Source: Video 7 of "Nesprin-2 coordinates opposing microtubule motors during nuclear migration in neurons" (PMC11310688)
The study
The authors ask how Nesprin-2 links the nucleus to the motors dynein and kinesin-1 in migrating mouse neurons. In cell lines they test Nesprin-2 fragments on a substitute cargo, the peroxisome: the drug rapalog joins an FKBP tag on peroxisomes to an FRB tag on the fragment.

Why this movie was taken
The nucleus is a very large cargo, so the assay was repeated in COS7 cells with peroxisomes made larger. All cells express the Nesprin-2 fragment SR48ΔKASH-FRB. Two methods were used: mVenus-SKL, which is imported into peroxisomes, and PEX-mCherry-GM130 C-ter, which ties peroxisomes together. The file appears to show them in that order (inferred from colours): first green peroxisomes in a magenta cell, then magenta peroxisomes in a green cell. The diffuse cell colour is probably a tubulin or fill marker; the movie's caption does not say. Left: merge; right: peroxisome signal in black. Rapalog added at 0 min; 30 s intervals for 1 h; the clock probably restarts for the second cell. Scale bar 10 µm.

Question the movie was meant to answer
How do enlarged peroxisomes move and distribute within the cell after rapalog, and is there any preferred direction?

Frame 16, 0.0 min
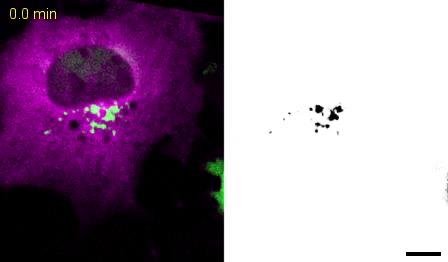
In this COS7 cell, a piece of the Nesprin-2 motor-linking machinery is about to be moved from the nucleus to a substitute cargo. Nesprin-2 normally sits in the outer nuclear membrane, held by its KASH domain, and its cytoplasmic part engages dynein, which walks toward microtubule minus ends (usually near the centrosome), and kinesin-1, which walks toward plus ends (mostly at the periphery). SR48ΔKASH lacks that membrane anchor, so rapalog can join its FRB tag to FKBP on peroxisomes. Any directed movement should then show which motors the fragment brings, and whether they can haul a bulky load.

At rapalog addition, the peroxisomes, marked here apparently by imported mVenus-SKL, lie mostly in one cluster against one side of the nucleus. The largest bodies are a few micrometres across, against roughly 0.1 to 1 µm for typical peroxisomes, though touching organelles may be merging into one signal; a few small ones lie farther out. The broad cytoplasm is almost empty of them, so outward transport would be easy to see, whereas inward transport would be partly hidden by this starting position. The cluster probably lies near the centrosome, but no marker shows it. The round unlabelled gaps nearby are probably vacuoles or lipid droplets.

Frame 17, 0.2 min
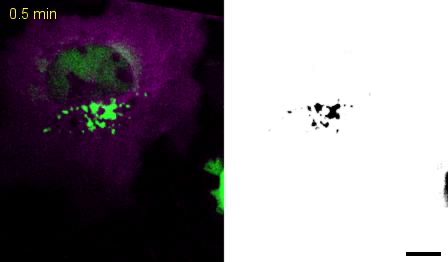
By 0.5 min the peroxisomes have not begun any clear directed run: the large bodies remain clustered beside the nucleus, and their small shift is shared by the nucleus, so it reflects the cell or focal plane moving rather than cargo transport. Within the cluster, a bar-like group on the side away from the nucleus now appears as two clumps, which suggests neighbouring peroxisomes are only loosely associated and being jostled.

More small peroxisomes show at the cluster's flanks, but mVenus signal also rises in the nucleus and in the neighbouring cell while the cell marker dims, so a focus or intensity change could reveal them without any outward movement.

This delay is reasonable. Rapalog must enter the cell and join FKBP to FRB, and enough SR48ΔKASH must then accumulate on each peroxisome to engage motors. A large body may also need several motors to overcome drag and tethers, though recruitment itself is not visible here.

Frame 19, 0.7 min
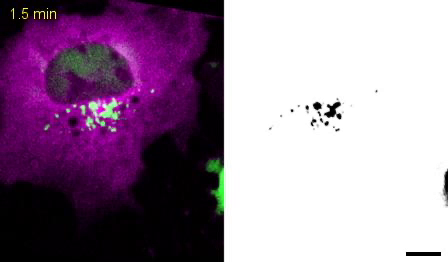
The large peroxisomes still have not travelled anywhere, but smaller ones are starting to shift independently of the nucleus. On the flank beneath one end of the nucleus, a small peroxisome sits roughly 2 µm farther from the cluster than at 0.5 min, mostly after a single step by 1.0 min. On the opposite flank, two neighbours separate in opposite directions, while the outermost one barely moves. This mixed direction could be early motor engagement or ordinary microtubule-based motility, and it shows no preferred route yet. The lower clump also resolves into several bodies, as loosely held peroxisomes would under small pulls.

The peroxisomes carry more of the cell-marker signal than the cytoplasm around them, by roughly a quarter, but they already showed an excess when rapalog was added and it has not clearly grown. Channel bleed-through could produce it, so even if the marker reports SR48ΔKASH-FRB, this is not yet evidence that rapalog is recruiting it. The marker has recovered from its dip throughout the cell, while nuclear mVenus stays at about twice its starting level; a change of focus or detection at rapalog addition remains the likeliest reason.

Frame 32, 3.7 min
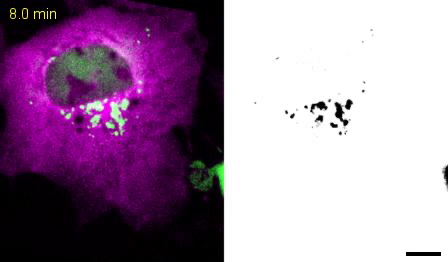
The peroxisomes are now dividing by size: a few small ones occupy distant cytoplasm, while the large bodies stay beside the nucleus. The small one that had edged out beneath the nuclear end is gone from there at 2.0 min, when a similar single body lies 9 µm farther along the nuclear side; at 2.5 min one lies another 11 µm on, near the cell edge. If these are the same peroxisome, it ran outward at about 0.3 µm/s, as kinesin-1 could drive. Bodies lying closer to the nucleus at 3.5 and 4.0 min may mark its return. By 8.0 min several small ones are scattered along that side, though some may have entered focus.

On the opposite flank, the outermost peroxisome is gone from its position by 3.5 min, and the nearest remaining ones lie closer to the cluster, so traffic is not purely outward. Bodies in the cluster also coalesce into fewer, coarser clumps, as inward dynein pull or simple crowding could produce.

Cell marker brightens between the clumps, where mVenus is weak, so bleed-through alone does not explain it. It could be tubulin near a centrosome or accumulated fragment. Meanwhile, the cell spreads a thin lamella into the neighbouring gap, without peroxisomes following yet.

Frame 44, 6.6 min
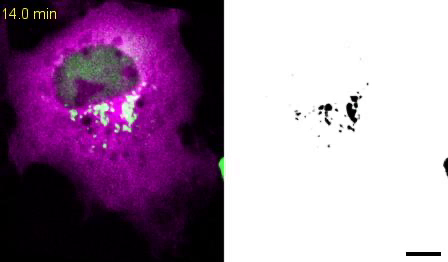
The peroxisomes now show traffic both ways, with inward movement probably dominating beyond the nuclear end. The small peroxisomes scattered there at 8.0 min are reduced to one conspicuous body by 11.0 min. A similar body then lies roughly 8 µm closer to the cluster at 12.0 min, and the chain joining the cluster to the nuclear end thickens. If it is the same peroxisome, dynein is the likely motor. This weakens my suggestion of sustained outward dispersal there, although focus loss could also hide bodies.

On the cluster's far side, a few small peroxisomes separate from 12.0 min and lie several micrometres out by 14.0 min, as kinesin-1 or ordinary motility could produce.

The large bodies stay beside the nucleus, which drifts by about 2 µm together with them. Some pack into a denser column, so local pulling or crowding rearranges the bulky cargo without dispersing it. The spreading lamella remains free of peroxisomes.

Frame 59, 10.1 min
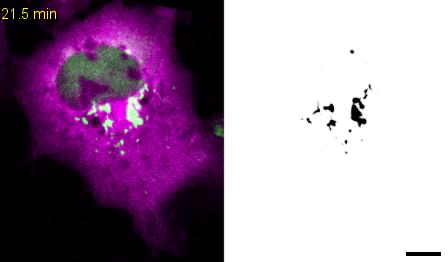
The peroxisomes continue to behave according to size: the bulky ones consolidate beside the nucleus while small ones make short excursions. Separate bodies below the large column draw up to its base between 17.5 and 20.5 min, leaving a more compact mass by 21.5 min. The middle group instead splits into two by 15.5 min and stays split. Dynein pulling toward a shared focus could produce the consolidation, but so could adhesion between neighbours. The bodies still flank the patch of bright cell marker rather than filling it.

Small peroxisomes skirt the nuclear end, and one settles on the opposite nuclear margin by about 19 min, staying until 21.5 min. This weakens my view that inward traffic dominates there. On the far side, the small bodies hover several micrometres out without progressing, as opposing motors or intermittent microtubule attachment could cause.

The cell itself retracts one flank while spreading on the other, and the nucleus becomes notched beside a vacuole-like gap, so some displacement reflects cell reshaping.

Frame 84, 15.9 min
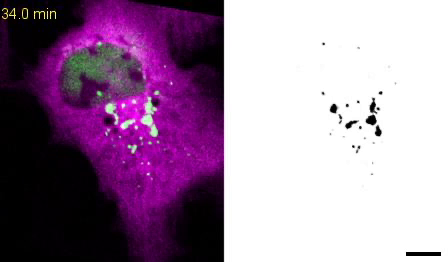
The peroxisomes in the bulky column now come apart, correcting my picture of steady consolidation: that packing was reversible, so these bodies were probably crowded or weakly adherent rather than fused. The upper part loosens between 23.5 and 25.5 min, and by 27.5 min distinct upper, middle and lower bodies are visible, remaining largely separate at 34.0 min. The main body also sits several micrometres farther from its earlier position, while the nucleus shifts only about 1 µm. Motors pulling unequally on neighbours could split the group, as could reshaping of the cytoplasm.

Movement remains mixed. Bodies on the retracting flank draw inward or disappear, and small peroxisomes now enter the bright marker patch they previously only flanked. Meanwhile, tiny ones reach about 20 µm from the nucleus, toward the cell's narrow process, consistent with kinesin-1 transport, although their tracks are unresolved. A clump at intermediate distance lingers from 30 min. Bulky cargo is therefore rearranging over a few micrometres, without a sustained run to the centre or periphery.

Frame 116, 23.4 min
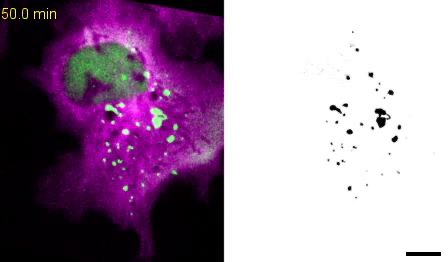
The peroxisomes are now dispersing more clearly, with intermediate-sized bodies joining the small ones in the outer cytoplasm. The lowest body of the bulky column lies apart from it at 39.5 min. A similar body sits roughly 6 µm farther out by 44.5 min, then falls back about 3 µm by 50.0 min. If it is the same one, kinesin-1 probably drove the outward phase, while dynein, elastic tethering or cell reshaping could explain the return. By 50.0 min a body about 1 µm across lies some 24 µm from the nucleus, toward the narrow process, where only tiny ones had reached.

The largest bodies stay within a few micrometres of the nucleus, repeatedly joining and separating. By 47.5 min the main one bears thin projections, and it has a loop at 50.0 min, as uneven motor pulling on membrane could produce. The bodies still mostly ring the bright marker patch; if that patch holds the centrosome, inward transport is not prevailing. Some spread may still reflect focus or the cell's narrowing process and newly spread lamella.

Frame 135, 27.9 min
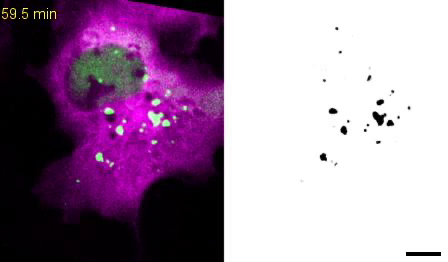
The peroxisomes now gather into fewer, coarser bodies, but largely where they have spread, so this is local regrouping more than a return to the nucleus. Separate bodies fall from about 30 to 20, while their average distance from the nuclear centre drops only from about 18 to 17 µm and the overall spread is unchanged. At 51.5 min a beaded arm joins the main body to a neighbour on its outer side; the arm shortens and the group is compact by 54.5 min. This supports physical links between peroxisomes, with dynein or elastic recoil probably drawing them in. The elongated body beside the nucleus also rounds up.

In the outer cytoplasm toward the narrow process, the scattered small peroxisomes give way to small clusters by 56.5 min and mainly one larger body, about 15 µm from the nucleus, by 59.5 min. Encounters and adhesion could explain this, since the peroxisome area there does not shrink, though the farthest small ones may have left focus. The process itself is thinning.

After nearly an hour, the bulky bodies still flank the bright marker patch, but the population is far more spread than at rapalog addition. Motors apparently engage this cargo and disperse part of it slowly, without a sustained run of the largest bodies in either direction.

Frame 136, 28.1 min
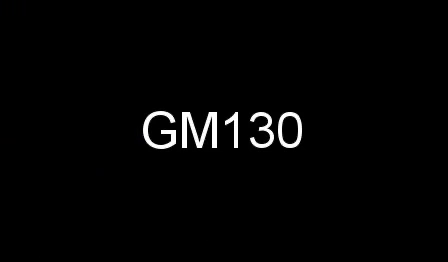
No cell is shown here: the title card ends the first cell's record and confirms that the GM130 method comes second, so the peroxisomes' disappearance is not a biological event.

GM130 is a cis-Golgi tethering protein, and its C-terminal end is known to bind GRASP65, which can self-associate and link membranes. Placed on peroxisomes through the PEX sequence, this fragment probably ties neighbours together in a similar way, though the movie does not show the mechanism. The cargo should then be a tethered cluster of organelles rather than peroxisomes enlarged by imported mVenus-SKL.

That makes a useful comparison. If tethered clusters also shift both ways without a sustained run, two-way motor engagement is a better explanation than a quirk of mVenus-filled peroxisomes. A clear inward or outward run would instead suggest that the first cell, or its enlargement method, masked a preference.

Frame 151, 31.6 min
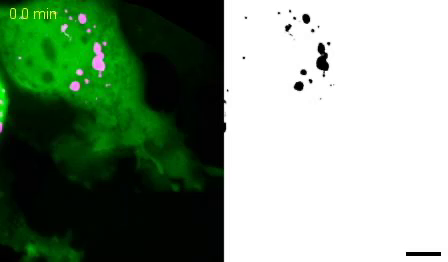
The second COS7 cell is at its own time zero, with peroxisomes apparently tied together by PEX-mCherry-GM130 C-ter before recruited SR48ΔKASH has had time to move them. The tether works unevenly: the largest mass, roughly 8 µm long, is made of joined lobes, as expected if neighbours adhere, while other bodies of 1 to 3 µm and tiny peroxisomes remain separate. One irregular group carries a thin tail, perhaps a stretched peroxisome or a short chain.

Most of the cargo forms a loose arc over about 20 µm beside the nucleus, instead of the first cell's tighter cluster. Gathering into one place would therefore be easier to see here, and outward runs would show in the broad process beyond, which is almost empty of peroxisomes.

The cell marker also fills the nucleus around dark, probably nucleolar, spots. That favours a soluble protein over tubulin in this cell, possibly the tagged fragment itself. No centrosome is marked, so inward direction must still be inferred.

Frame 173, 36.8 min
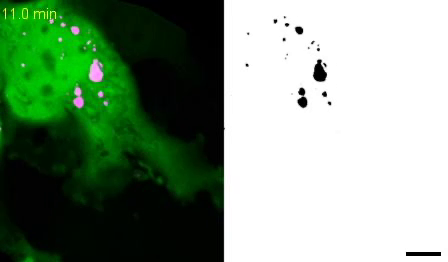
The tethered peroxisomes compact locally during the first 11 min of this cell's record but do not yet converge or run outward. By 2 min the lobes of the largest mass draw together; it then shortens from about 8 to 6 µm and becomes teardrop-shaped. Two bodies at the nuclear margin close on each other more slowly, reaching contact at 11 min after forming brief projections. GM130-based adhesion could explain this, with motors helping by bringing neighbours together, so compaction alone does not show dynein transport.

The cargo's displacement of about 4 µm is shared by the nucleus and roughly by the cell's surroundings, so it mostly reflects field drift or cell movement. Relative to the nucleus, the big mass barely moves and the arc still spans about 20 µm. Small peroxisomes near it shift a few micrometres in different directions, and the thin tail disappears, perhaps by breaking or leaving focus. The broad process remains essentially empty, so early behaviour matches the first cell: bulky cargo rearranges without a preferred direction.

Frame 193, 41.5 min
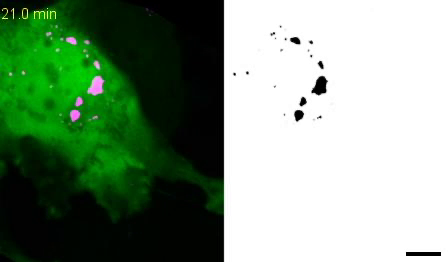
The tethered peroxisomes now look pulled in several directions at once, but they still do not travel. Between 12.5 and 14.5 min on this cell's clock, the largest mass changes from a smooth teardrop to a jagged body with points on different sides, a shape that adhesion alone would not readily produce. Motors on recruited SR48ΔKASH, gripping different microtubules, probably stretch it. A lobe at the end toward the rest of the arc has separated by 17.5 min and lies with a gap of about 2 µm by 21 min, while the remaining mass becomes more compact.

The pair at the nuclear margin also separates again, so the contact I described was transient; its larger member has a pointed outer tip.

These forces appear to balance: relative to the nucleus, the big mass hardly shifts, and the arc still spans about 20 µm. The cell spreads a brighter lamella beside its thinning process, but no clear peroxisomes enter it, so cell spreading is not carrying this cargo outward.

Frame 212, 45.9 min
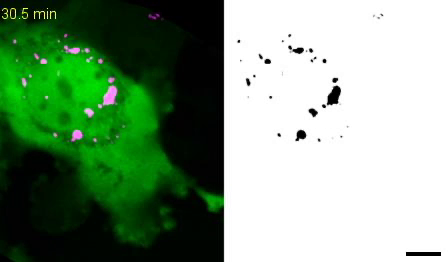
The tethered peroxisomes spread around the nucleus rather than gathering at one point. Between 21 and 30.5 min, the lower body of the nuclear-margin pair moves away from its partner, their separation widening from about 4 to 7 µm, and the arc lengthens to about 24 µm. More small and medium bodies appear along the opposite nuclear margin, though focus or drift may have revealed some.

The largest mass narrows into a wedge with a pointed corner facing the pair, where a small body lies detached by 27.5 min. Such drawing-out fits motors pulling against GM130 tethers. The lobe lost earlier now nearly touches the mass again, so that separation was partly reversible.

One or two tiny peroxisomes briefly appear about 13 µm out toward the process at 22.5–24 min, as kinesin-1 could produce, but no large body follows. Others line the outer edge of a granular, marker-poor zone, probably crowded with organelles. Meanwhile the cell flank bulges beside the mass and the nuclear region broadens, so reshaping may contribute to the spread.

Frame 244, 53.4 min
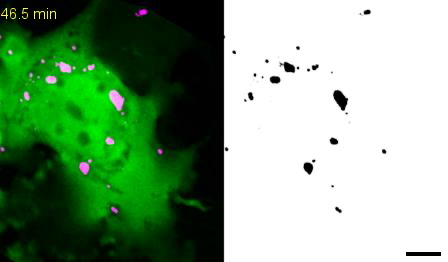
The small tethered peroxisomes now make the clearest outward move in this cell. Several leave the edge of the granular zone beside the nucleus and enter the formerly empty process. The farthest position they occupy advances roughly 9 µm between 36 and 41 min on this cell's clock, much more than the nucleus moves, then changes little. By 46.5 min a body 1–2 µm long lies about 15 µm beyond the nearest large one. Another appears near the cell flank at 43 min, perhaps from another focal plane, and advances about 10 µm along it by 46.5 min while the nucleus hardly moves. Kinesin-1 is the likely motor, though individual tracks in the process are unresolved and the flank is reshaping.

The bulky cargo spreads differently. The nuclear-margin pair separates from about 7 to 10 µm while the nucleus itself shifts several micrometres toward the process and its nucleolar pattern turns slightly. On the opposite nuclear margin two bodies about 3 µm across build up by the early forties, through clustering or by coming into focus. The largest mass lags behind, so its changed place beside the nucleus partly reflects nuclear movement and cell reshaping. Its brief tail at 44 min again suggests local pulling. Nothing gathers at one centre, so net inward transport looks unlikely here, and outward transport seems favoured mainly for small bodies.

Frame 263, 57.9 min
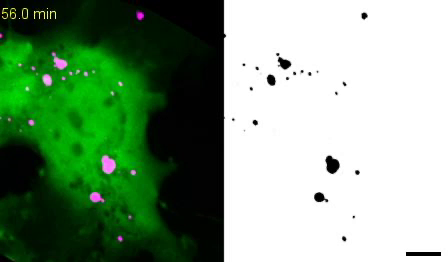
The bulky tethered peroxisomes now make a sustained move, which corrects my view that outward transport mainly favours small bodies. The largest mass slides past the nucleus toward the process, covering about 18 µm between 46.5 and 56 min while the nucleus advances only about 2–3 µm. It catches the smaller body ahead at about 51 min; the two part briefly at 52.5 min, then rejoin by 53 min and keep going as one lobed mass, so their contact is adhesive or loose rather than a fusion.

Another large body moves roughly 9 µm the same way, and the leading small one about 8 µm. Kinesin-1 on recruited SR48ΔKASH is the likely driver. The average, near 2 µm/min, is far below the roughly 0.5–1 µm/s known for single kinesin-1 motors, as drag, tethers or opposing dynein could explain.

Two large bodies on the opposite side of the nucleus stay almost in place, so the cargo divides rather than converging. The flank retracts as the process reshapes and the small body there returns inward with it, but uniform cell movement cannot explain this divergence.

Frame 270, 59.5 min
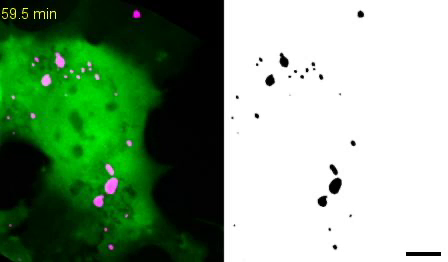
The bulky tethered peroxisomes keep moving toward the process, but the mass that carried them breaks up on the way. It stays nearly still until 57 min, then its main body moves about 6 µm by 59.5 min, fastest at first, while the nucleus barely shifts. The trailing lobe is separate by 58 min, stretches along the route and nearly regains contact. Motors, probably kinesin-1, pulling unequally could break the GM130 links. The next large body advances only 1–2 µm, so the gap between them narrows.

A small peroxisome touches the mass at 57 min, is separate by 58 min, and is gone from its side at 59 min, when a similar body lies about 11 µm back toward the nucleus. That could be a fast dynein run, but a faint, out-of-focus spot was already nearby.

The opposite large pair stays put. Bulky cargo can therefore run outward here, unlike in the first cell, yet neither cell gathers it at one centre.

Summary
Nesprin-2 normally couples the nucleus to dynein and kinesin-1. Here, rapalog should place its SR48ΔKASH fragment on enlarged peroxisomes, so that recruited motors must haul bulky cargo.

In the first cell (mVenus-SKL), peroxisomes begin clustered beside the nucleus. Small ones shift both ways within minutes, including a probable outward run at 1.5–2.5 min. The bulky column packs by about 14–21.5 min, loosens from 23.5 min, and some bodies move farther out by 39.5–50 min. They then regroup locally into fewer, coarser bodies without drawing back much: the overall spread is about 3.6 µm at 0 min, 9.4 µm at 50 min and 9.7 µm at 59.5 min (root-mean-square distance from their centre).

In the second cell (PEX-mCherry-GM130 C-ter), tethered masses first compact, then become jagged and shed lobes by 21 min. Small peroxisomes enter the process at about 36–41 min. From 46.5 to 56 min the largest mass slides about 18 µm past the nucleus toward the process, and continues to 59.5 min, while another large pair stays on the opposite side. Kinesin-1 is the likely outward motor, with dynein, tethers and drag probably resisting.

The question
The movie answers this partly. Enlarged peroxisomes rearrange slowly and disperse, and neither cell gathers them at one centre. In the first cell, movement is mixed, with net spreading between 0 and 59.5 min. In the second, the cargo divides: the nearly stationary arrangement at 21 min becomes two widely separated groups by 59.5 min, and the sustained bulky run at 46.5–59.5 min goes outward. Outward movement is therefore favoured over convergence, but no single direction is shared by all bodies.

The paper's companion movies of this assay, apparently with ordinary peroxisomes, support this reading. BicD2 draws them into one compact mass by 30 min, Kif5B scatters them to the periphery by 15 min, and SR48 scatters many slowly while a central remnant stays. With SR48-LEAA most remain beside the nucleus at 60 min; its name suggests loss of the kinesin-1-binding LEWD motif (motif described in PMC13001094), which would make kinesin-1 the outward motor. For the enlarged cargo itself, two cells, no marked centrosome or microtubule polarity, no visible no-rapalog control, and concurrent changes in focus and cell shape leave motor direction inferred.

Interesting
1. The bulky mass in the second cell starts its long run only after about 46 min, while the large pair on the opposite side of the nucleus hardly moves. Enough motors may have to accumulate, or a restraint may have to break; cell reshaping may also help. The run is clear, its cause uncertain. Test by imaging fragment and motor recruitment per peroxisome, with kinesin-1 or dynein depleted and microtubules marked.

2. Peroxisomes form points, tails and a loop, and clusters separate and rejoin. Opposing motors may stretch membranes against reversible adhesion. I am moderately confident in the pulling, less so in true contact. Test with higher-resolution membrane imaging, motor-binding mutants, nocodazole and electron microscopy.

3. Diffuse mVenus signal persists in the first cell's nucleus. Peroxisomal import may be saturated, leaving mVenus-SKL in the cytosol and able to enter the nucleus, though autofluorescence or bleed-through is possible; confidence is low. Test with lower expression, extra PEX5 (the import receptor) and single-channel controls.

